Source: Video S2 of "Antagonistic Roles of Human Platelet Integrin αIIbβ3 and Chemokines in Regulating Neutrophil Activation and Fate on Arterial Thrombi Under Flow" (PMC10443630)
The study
The authors perfuse human whole blood over collagen in a microfluidic flow chamber to form platelet thrombi, and test how platelets affect the adhesion, movement and activation of leukocytes, mostly neutrophils.

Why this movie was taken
It belongs to a pair comparing leukocytes on untreated thrombi with those on thrombi post-perfused with iloprost (10 nM), a platelet inhibitor that raises cyclic AMP. Type III thrombi were made with tissue factor and coagulation. Leukocytes loaded with the calcium probe Fluo-4 were perfused over them. Fluo-4 fluorescence, which rises with cytosolic calcium, is shown in pseudocolour over grey bright-field; in a rainbow scale, blue would be lower and green higher, but no scale is printed. Single confocal panel, 213 x 213 µm. The recording is stated as 10 min, at 0.2 Hz; the file has 340 frames, which does not match, so the frame interval is uncertain.

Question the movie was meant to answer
How do calcium signals and movements of leukocytes on thrombi behave over time when the platelets have been treated with iloprost?

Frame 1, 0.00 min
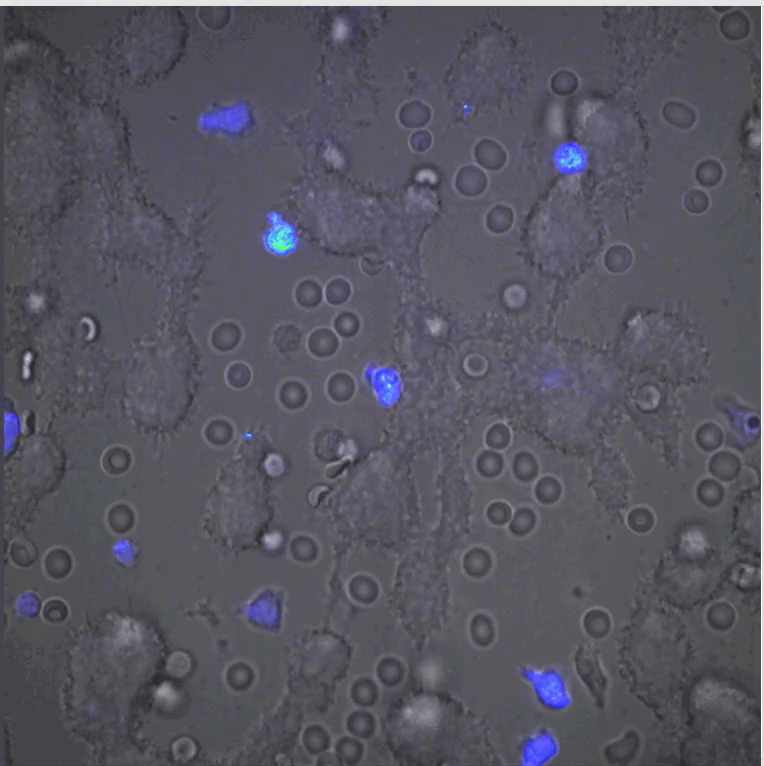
Leukocytes, probably mostly neutrophils, have settled among platelet thrombi on collagen, and several already look activated. Platelets build these thrombi by binding collagen and von Willebrand factor, then secreting; here tissue factor also drove thrombin formation. In other work, platelet P-selectin captures neutrophils through PSGL-1 and by itself makes adherent neutrophils release calcium under flow (PMC5291781), while platelet chemokines such as CXCL7 trigger integrin activation and crawling. Iloprost raises platelet cAMP and restrains secretion and further P-selectin exposure (PMC11810529), though P-selectin already exposed should remain; neutrophils carry its receptor too (PMC11270934), so it could also act on them directly. Nothing in the frames reports whether these platelets received it.

The thrombi are rough-edged mounds, some linked by thin platelet bridges, with unlabelled red cells lying between them. About ten cells carry Fluo-4. Some are tapered or drawn out, as expected of spread, polarised cells, while others are round, perhaps recently arrived or unstimulated. Cytosolic calcium seems to differ between them: one leukocyte beside a thrombus, with a small protrusion, has the strongest Fluo-4 signal, and a rounded cell touching another thrombus is moderately high. Most of the rest are low, including several on open surface away from thrombi. Uneven dye loading could contribute to these differences, so changes within each cell will be more telling. One frame cannot show whether any cell is crawling.

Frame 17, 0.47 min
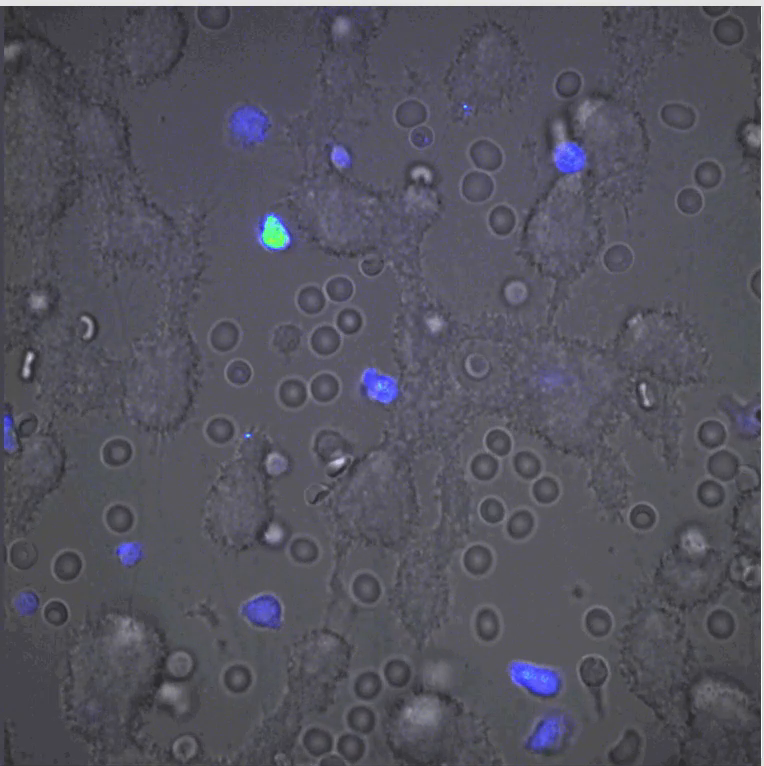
Several leukocytes are crawling or reshaping from the start, so whatever treatment the platelets received has left motility in place. Near the lower thrombi, one labelled cell advances about 5 µm, its body filling out toward its former narrow protrusion, and its neighbour shifts about as far. The central cell broadens its protrusion beside a thrombus, probably through actin assembly at the front and myosin contraction behind. The upper-left cell instead draws in its elongated end and rounds up, its centre shifting about 6 µm.

Calcium follows a different pattern. The brightest cell first absorbs its small protrusion into a more compact body with Fluo-4 fluctuating only modestly, then jumps to a high signal across most of the cell in the last frame. Store release followed by calcium entry probably explains this, although compaction may add some brightness. Meanwhile, the round cell touching another thrombus dims, suggesting its calcium is falling. The crawling cells remain low, so movement here does not require a sustained high calcium signal.

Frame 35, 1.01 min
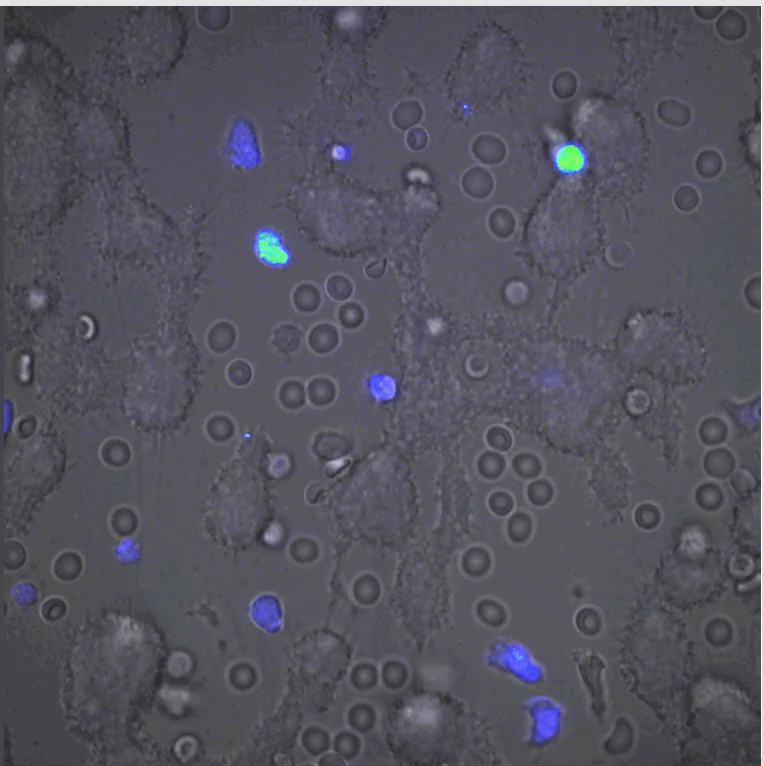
Leukocytes near the thrombi are firing separate calcium transients. In the brightest cell, Fluo-4 climbs gradually, peaks midway, then declines as the cell lengthens, pinches at its waist and shifts about 4 µm. Pumping back into stores and out across the membrane probably drives the fall. The round cell wedged between thrombi first shows only speckled rises, then jumps to a high signal throughout within one sampled step while staying in place. Its earlier dimming was therefore a lull. Local release may have recruited a cell-wide rise through IP3 receptors. Platelet P-selectin could be the trigger, since on immobilised P-selectin under flow adherent neutrophils fire such bursts without chemokines (PMC5291781), but platelet chemokines could act as well.

Migration continues at low calcium: one lower cell advances about 7 µm, and the rounded upper-left cell elongates again and moves. The central cell withdraws its lobe toward the body beside the thrombus, so that lobe did not become a lasting crawling front.

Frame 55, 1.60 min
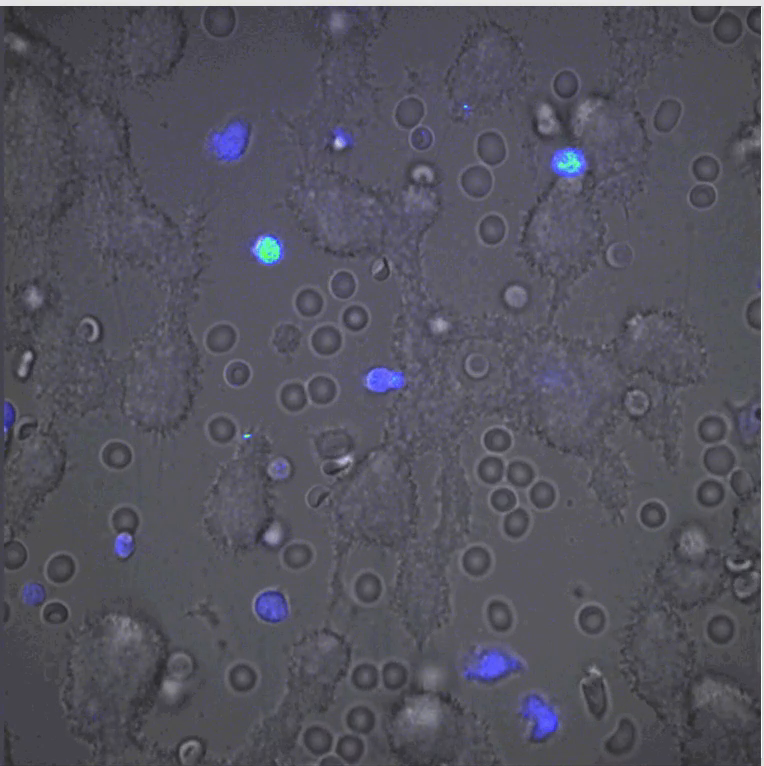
The round leukocyte wedged between thrombi is producing repeated calcium spikes, so this surface supports recurrent signalling. Its Fluo-4 signal falls to low over a few images, stays there briefly, then climbs to its highest level so far before dropping again, all without the cell leaving its site. Cycles of IP3-driven store release and pump-mediated clearance, with entry refilling the stores, probably produce this rhythm; the two peaks lie about 0.6 min apart if the file spans 10 min. The other bright cell behaves differently: its calcium stays raised with modest fluctuation while it lengthens, then rounds up almost in place.

At low calcium, the central cell pushes a new lobe about 5 µm long onto the neighbouring thrombus, while its body barely moves. Its earlier withdrawal was therefore a pause in probing. One lower cell crawls about 6 µm behind a broad front, leaving a tapered rear, and the upper-left cell turns and advances. The strongest calcium signals again belong to the less mobile cells.

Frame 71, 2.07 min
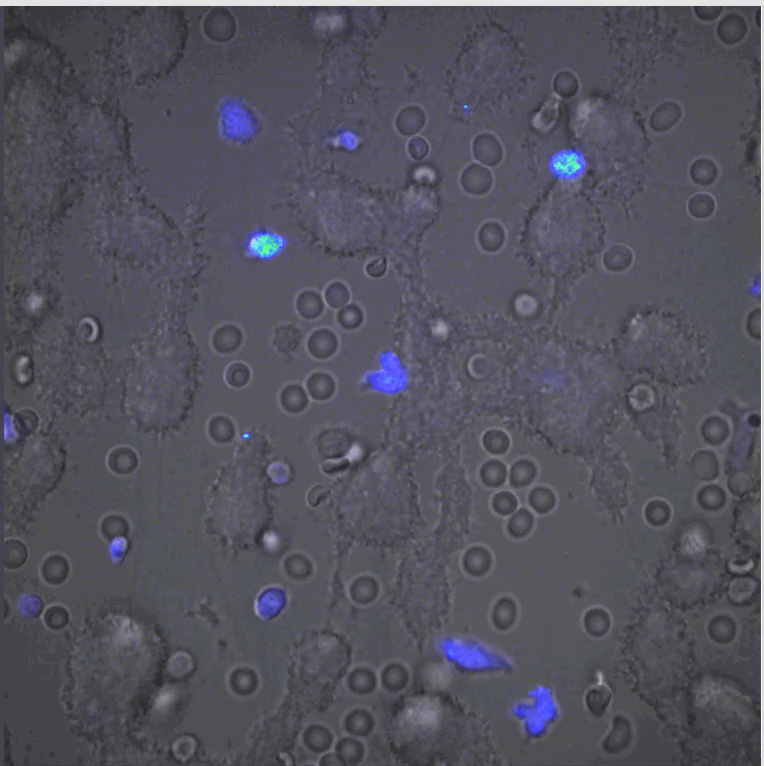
The wedged leukocyte fires again, so its calcium spiking is recurrent. This time Fluo-4 ramps up over about six images, roughly 20 s if the file spans 10 min, to near its previous peak, then drops to moderate between two images while the cell stays in place. A slow ramp with an abrupt end contrasts with its first spike, which rose at once and decayed over several images, so release builds at different rates from spike to spike. The other bright cell raises its calcium at about the same time as it stretches, then dims as it shortens. The two may share a stimulus, but one coincidence is weak evidence. The low cells do not brighten with them, which argues against a field-wide imaging change.

Crawling continues at low calcium. The central cell blunts its lobe on the thrombus, then extends another at roughly a right angle along the thrombus edge, probably as actin assembly shifts to a new front. One lower cell streamlines and advances about 6 µm, trailing a tapered rear, and the upper-left cell moves a similar distance. The lower cell's neighbour sends out several lobes with little net progress, perhaps because competing fronts have not resolved.

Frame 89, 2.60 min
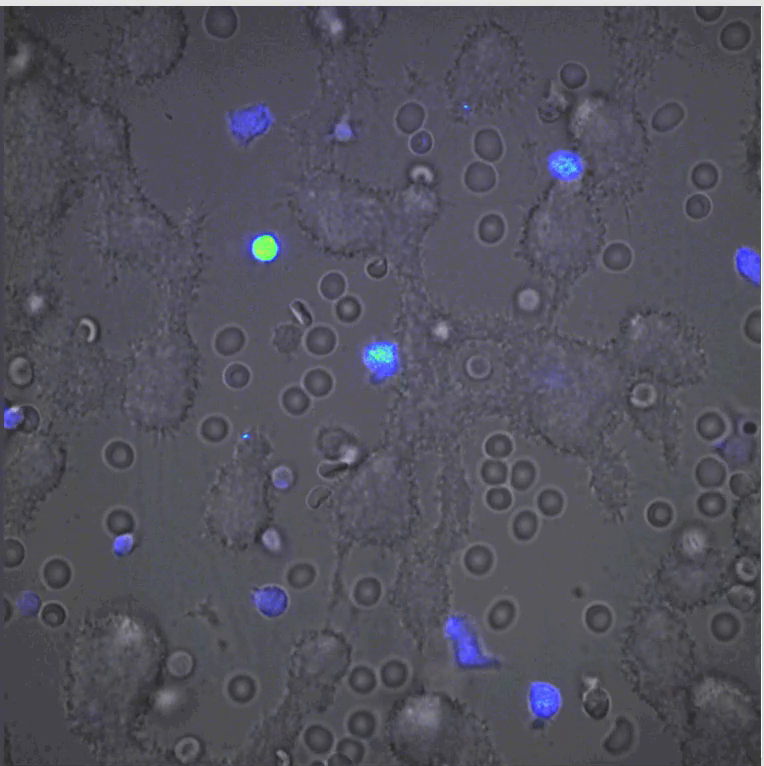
The repeatedly bright leukocyte beside the thrombus turns a renewed calcium rise into rounding. Fluo-4 intensifies in its main body, fills a lobe pushed out below, and the cell finally pulls into a sphere with uniformly high signal, though still short of its peak at 0.77 min. Calcium-driven myosin contraction and weakened adhesion could explain the rounding, though a thicker cell also looks brighter. The wedged leukocyte stays moderate and dims slightly meanwhile, which weakens the earlier idea that the two share a stimulus.

The central cell, low until now, closes the notch between its lobes, shifts about 4 µm along the thrombus edge, then brightens over much of its body at the last step. A motile leukocyte touching platelets can therefore switch on calcium signalling; its local trigger is unknown.

Elsewhere, crawling continues at low calcium. One lower cell swings its front toward the platelet strand while its tail lags, its neighbour resolves its competing lobes into a compact body, and another leukocyte crawls in from the edge.

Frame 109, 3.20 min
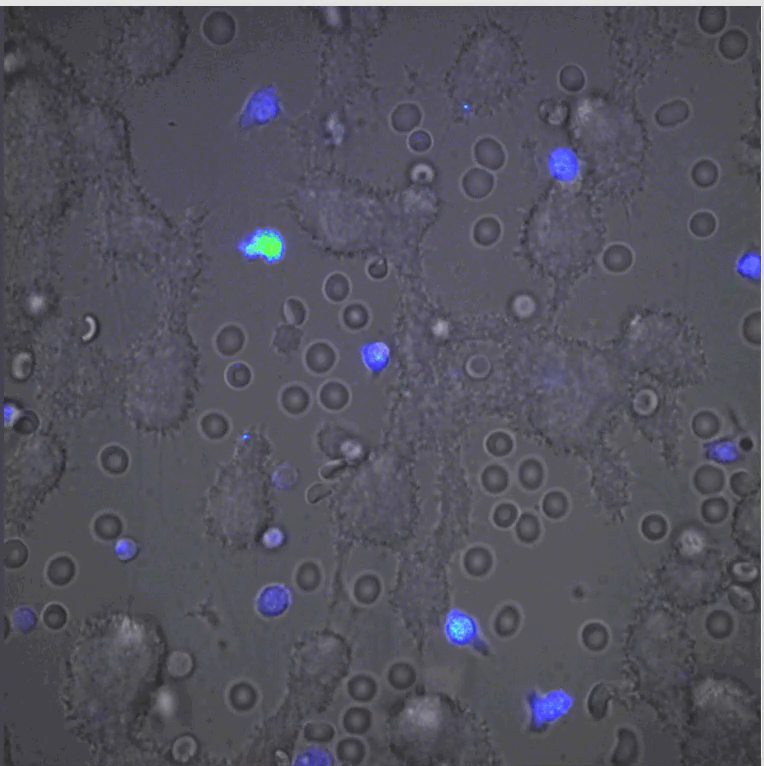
The lower crawling leukocyte switches on calcium signalling as it stops at the tip of the platelet strand. Its front barely advances while its body gathers up behind, and Fluo-4 rises first in the front half, then across the rounded body, leaving a thin, dim tail. Platelet-bound ligands or chemokines on the strand may trigger store release, with myosin contraction drawing in the rear. The front was already near the strand before the rise, however, and rounding thickens the cell, which could add to the signal.

The central cell's rise proves brief: Fluo-4 falls to low as the cell compacts at the thrombus edge. The wedged cell fluctuates and ends low. The repeatedly bright cell holds its high signal as a smooth sphere for about half the interval, dips by roughly 40% as its surface roughens, then recovers calcium while pushing out a lobe about 5 µm long. Protrusion and a calcium recovery can therefore go together.

The upper-left cell crawls about 5 µm at low calcium, and the lower cell's compact neighbour re-extends lobes.

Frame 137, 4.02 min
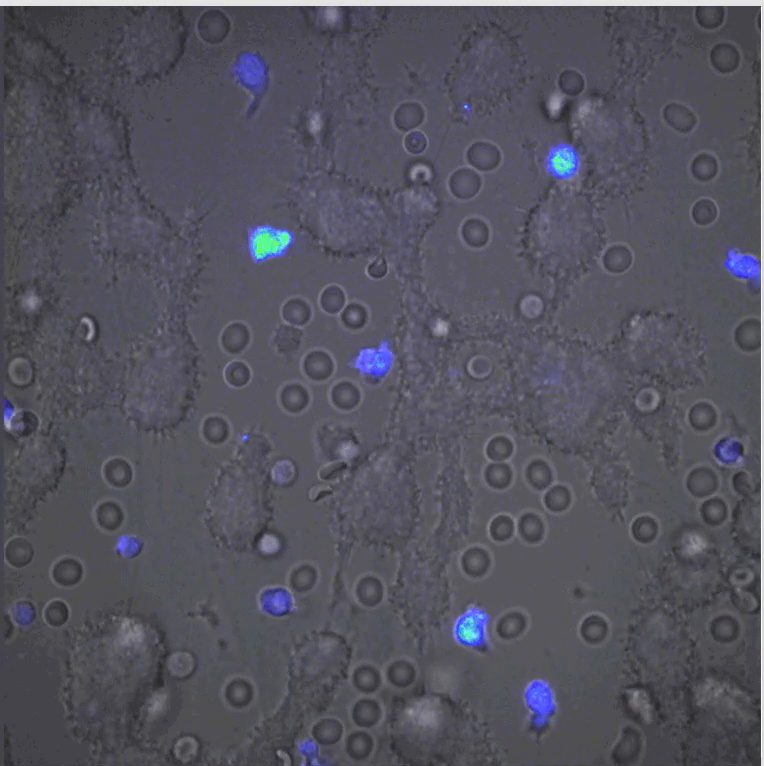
The wedged leukocyte fires another full calcium spike, as high as its previous strongest. Fluo-4 builds from low to near-maximal over three images, about 10 s if the file spans 10 min, stays high only briefly, then falls through a small rebound to low and rises again to moderate by the end. The cell stays round and in place, as expected if store release and clearance cycle without driving migration.

The repeatedly bright cell keeps its calcium high while its body flows into its new lobe. It then reverses and broadens toward the adjacent thrombus, so high calcium allows repolarisation but yields little net travel. At the strand tip, the lower cell draws in most of its tail and shifts about 3 µm away with calcium still raised; its stop was therefore temporary.

Low-calcium cells still crawl farthest: the upper-left cell advances about 10 µm, trailing a long thin tail that probably de-adheres slowly. The central cell extends a lobe along the thrombus edge, adds a second on the opposite side, then mostly withdraws the first, so its competing fronts produce little progress.

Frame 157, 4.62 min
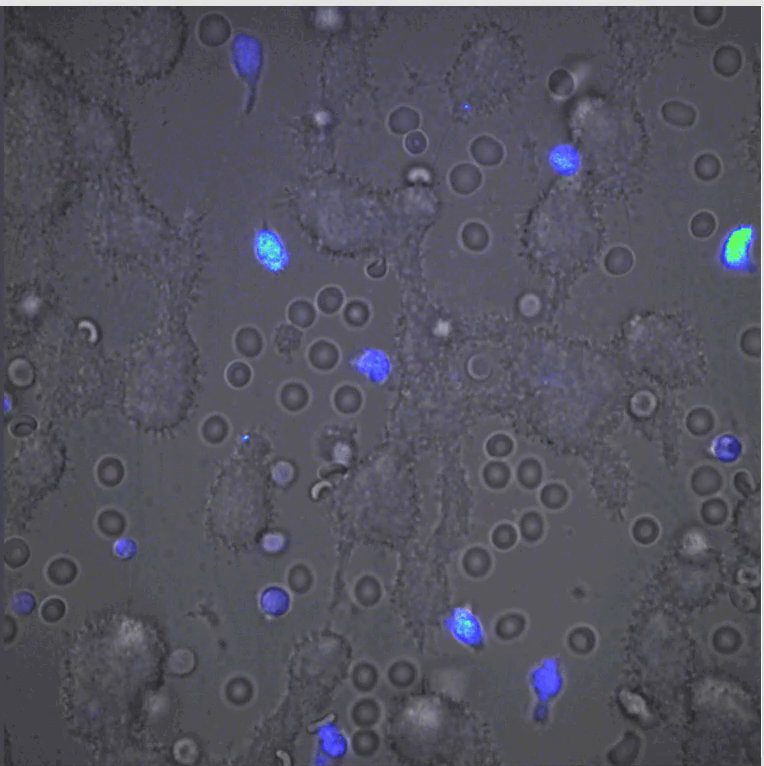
A low-calcium leukocyte near the field edge switches on the interval's strongest calcium rise while migrating. It first gathers into a wedge and advances about 5 µm with Fluo-4 low, then jumps to a high signal through most of its body within one sampled step and stays high as it curves, its rear dimmer. Store release followed by entry probably drives this. It touches no obvious thrombus, so a soluble cue or the collagen surface may be the trigger.

The other signals decline: the wedged cell peaks, drops quickly to low and rebounds only weakly, while the previously brightest cell dims as it narrows and turns. The strand-tip cell stays moderately raised and extends a thin, dim lobe back toward the strand, so its retreat did not last.

At low calcium, its lower neighbour sends out a new front and advances about 7 µm with a tapered tail. The upper-left cell continues about 5 µm, and the central cell draws in its lobes.

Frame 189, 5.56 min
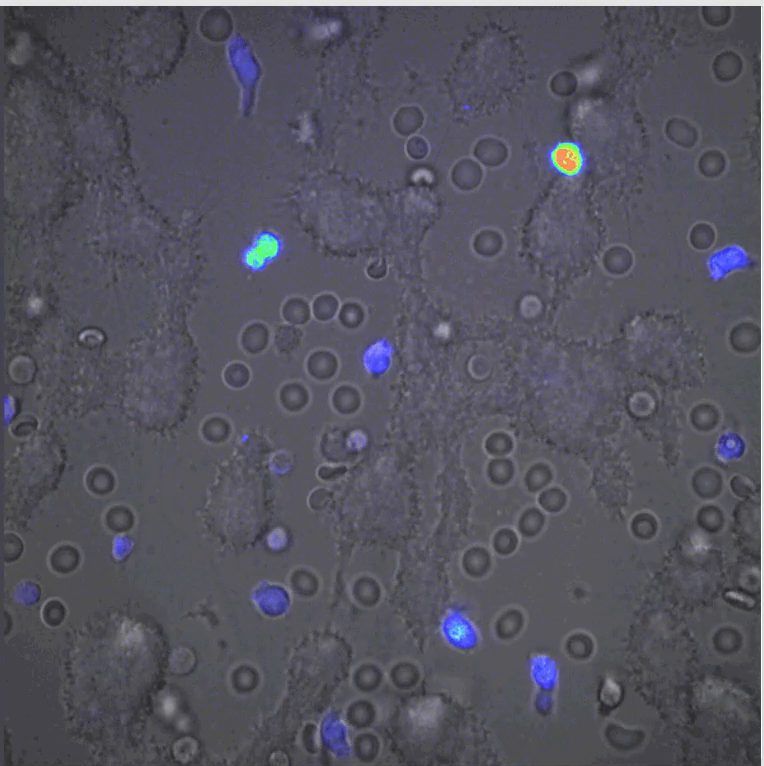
The wedged leukocyte fires two full calcium spikes, returning close to baseline between them. Fluo-4 first builds to a high peak near 4.8 min that lasts two images, eases through a weaker shoulder to low, flickers, then jumps from low to near the top of its displayed range within one sampled step while the cell stays in place. Near-complete clearance followed by regenerative IP3-driven release would explain the second spike.

The leukocyte near the field edge loses its high signal over two images, so its rise was a transient. At low calcium it compacts, bends and sends a front toward the field interior, shifting about 5 µm. Calcium may have helped it repolarise, but turning continues without it. The other repeatedly bright cell re-fires more than once, finally rounding and then pinching at the waist, with little travel.

At low calcium, the upper-left crawler gathers up and re-elongates without net progress. The central cell probes along the thrombus edge, then compacts, while a previously round lower-left leukocyte begins to spread, suggesting firmer adhesion.

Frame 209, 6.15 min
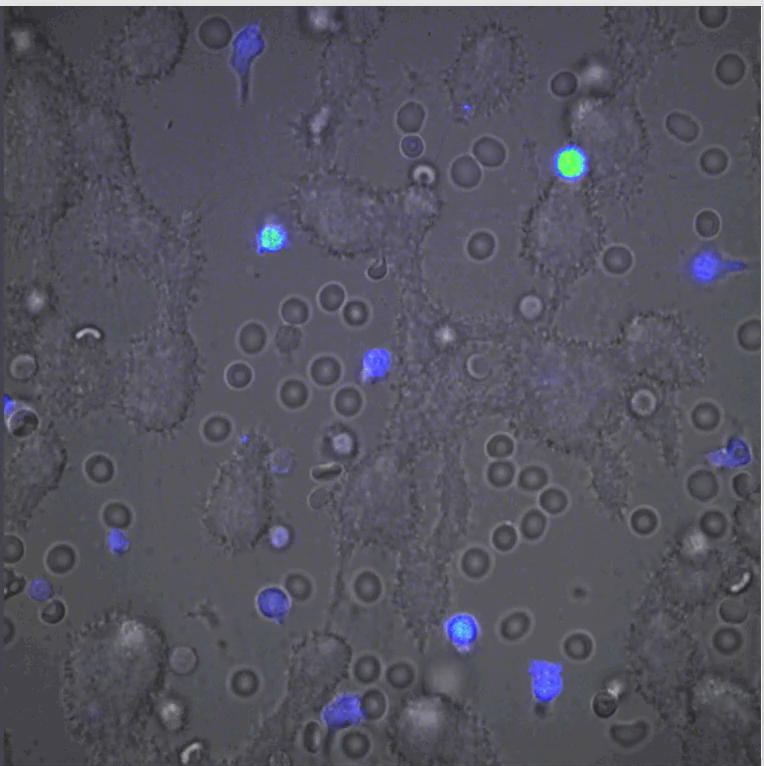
The wedged leukocyte shifts from spiking to a sustained calcium elevation. Its Fluo-4 falls from the peak to moderate, rebounds within one sampled step near 5.9 min, then stays high while the cell remains round and in place. Continued entry balancing clearance could hold this level, but so could repeated store release; in other work the neutrophil response to P-selectin came from stores (PMC5291781).

The strand-tip cell reaches its strongest signal in the same image as that rebound, and the other repeatedly bright cell and, faintly, the field-edge cell rise one image earlier. A shared soluble cue is possible, but such coincidences are not clearly more common than chance across the recording. The falls differ, with the strand-tip cell returning to moderate while the wedged cell stays high, so each cell probably clears calcium independently. The repeatedly bright cell loses its waist, compacts into a short-spiked body and shifts about 5 µm toward the adjacent thrombus.

At low calcium, the field-edge leukocyte crawls inward about 6 µm and tapers its rear into a thin tail, confirming that migration outlasts its transient. The upper-left cell resumes crawling, about 5 µm, and a cell at the lower edge advances about 7 µm. A previously round leukocyte on the opposite side extends, withdraws and re-extends a thin lobe, suggesting early spreading.

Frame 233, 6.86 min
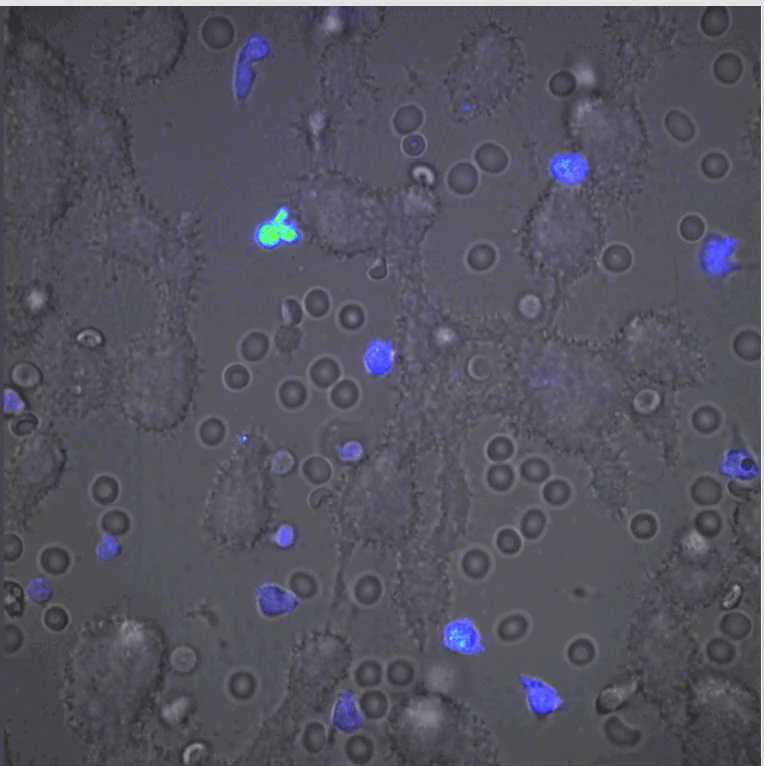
The wedged leukocyte ends its sustained calcium elevation. Fluo-4 stays high, with one dip, until about 6.4 min, so the plateau lasted roughly half a minute; it then falls within one sampled step to a speckled moderate level and sinks to low as the cell flattens slightly in place. Entry or release has probably slackened, letting pumps dominate, so the plateau was a prolonged transient rather than permanent activation.

The repeatedly bright cell does the opposite: its calcium dips, recovers in the body, and then a dimmer lobe extends before the strongest signal fills the body and two lobes about 6 µm long, directed toward the adjacent thrombus. Protrusion began several images before the calcium peak reached the lobe, so calcium may reinforce outgrowth rather than start it. The opposing changes again suggest cell-autonomous timing.

At low calcium, the field-edge leukocyte withdraws its tail and shifts about 4 µm, mostly along the field edge, so its inward run has ended, while the upper-left cell broadens its thin tail with little travel. The round lower-left leukocyte grows a tapered protrusion, strengthening the evidence for spreading. The strand-tip cell, moderately raised, also begins to flatten.

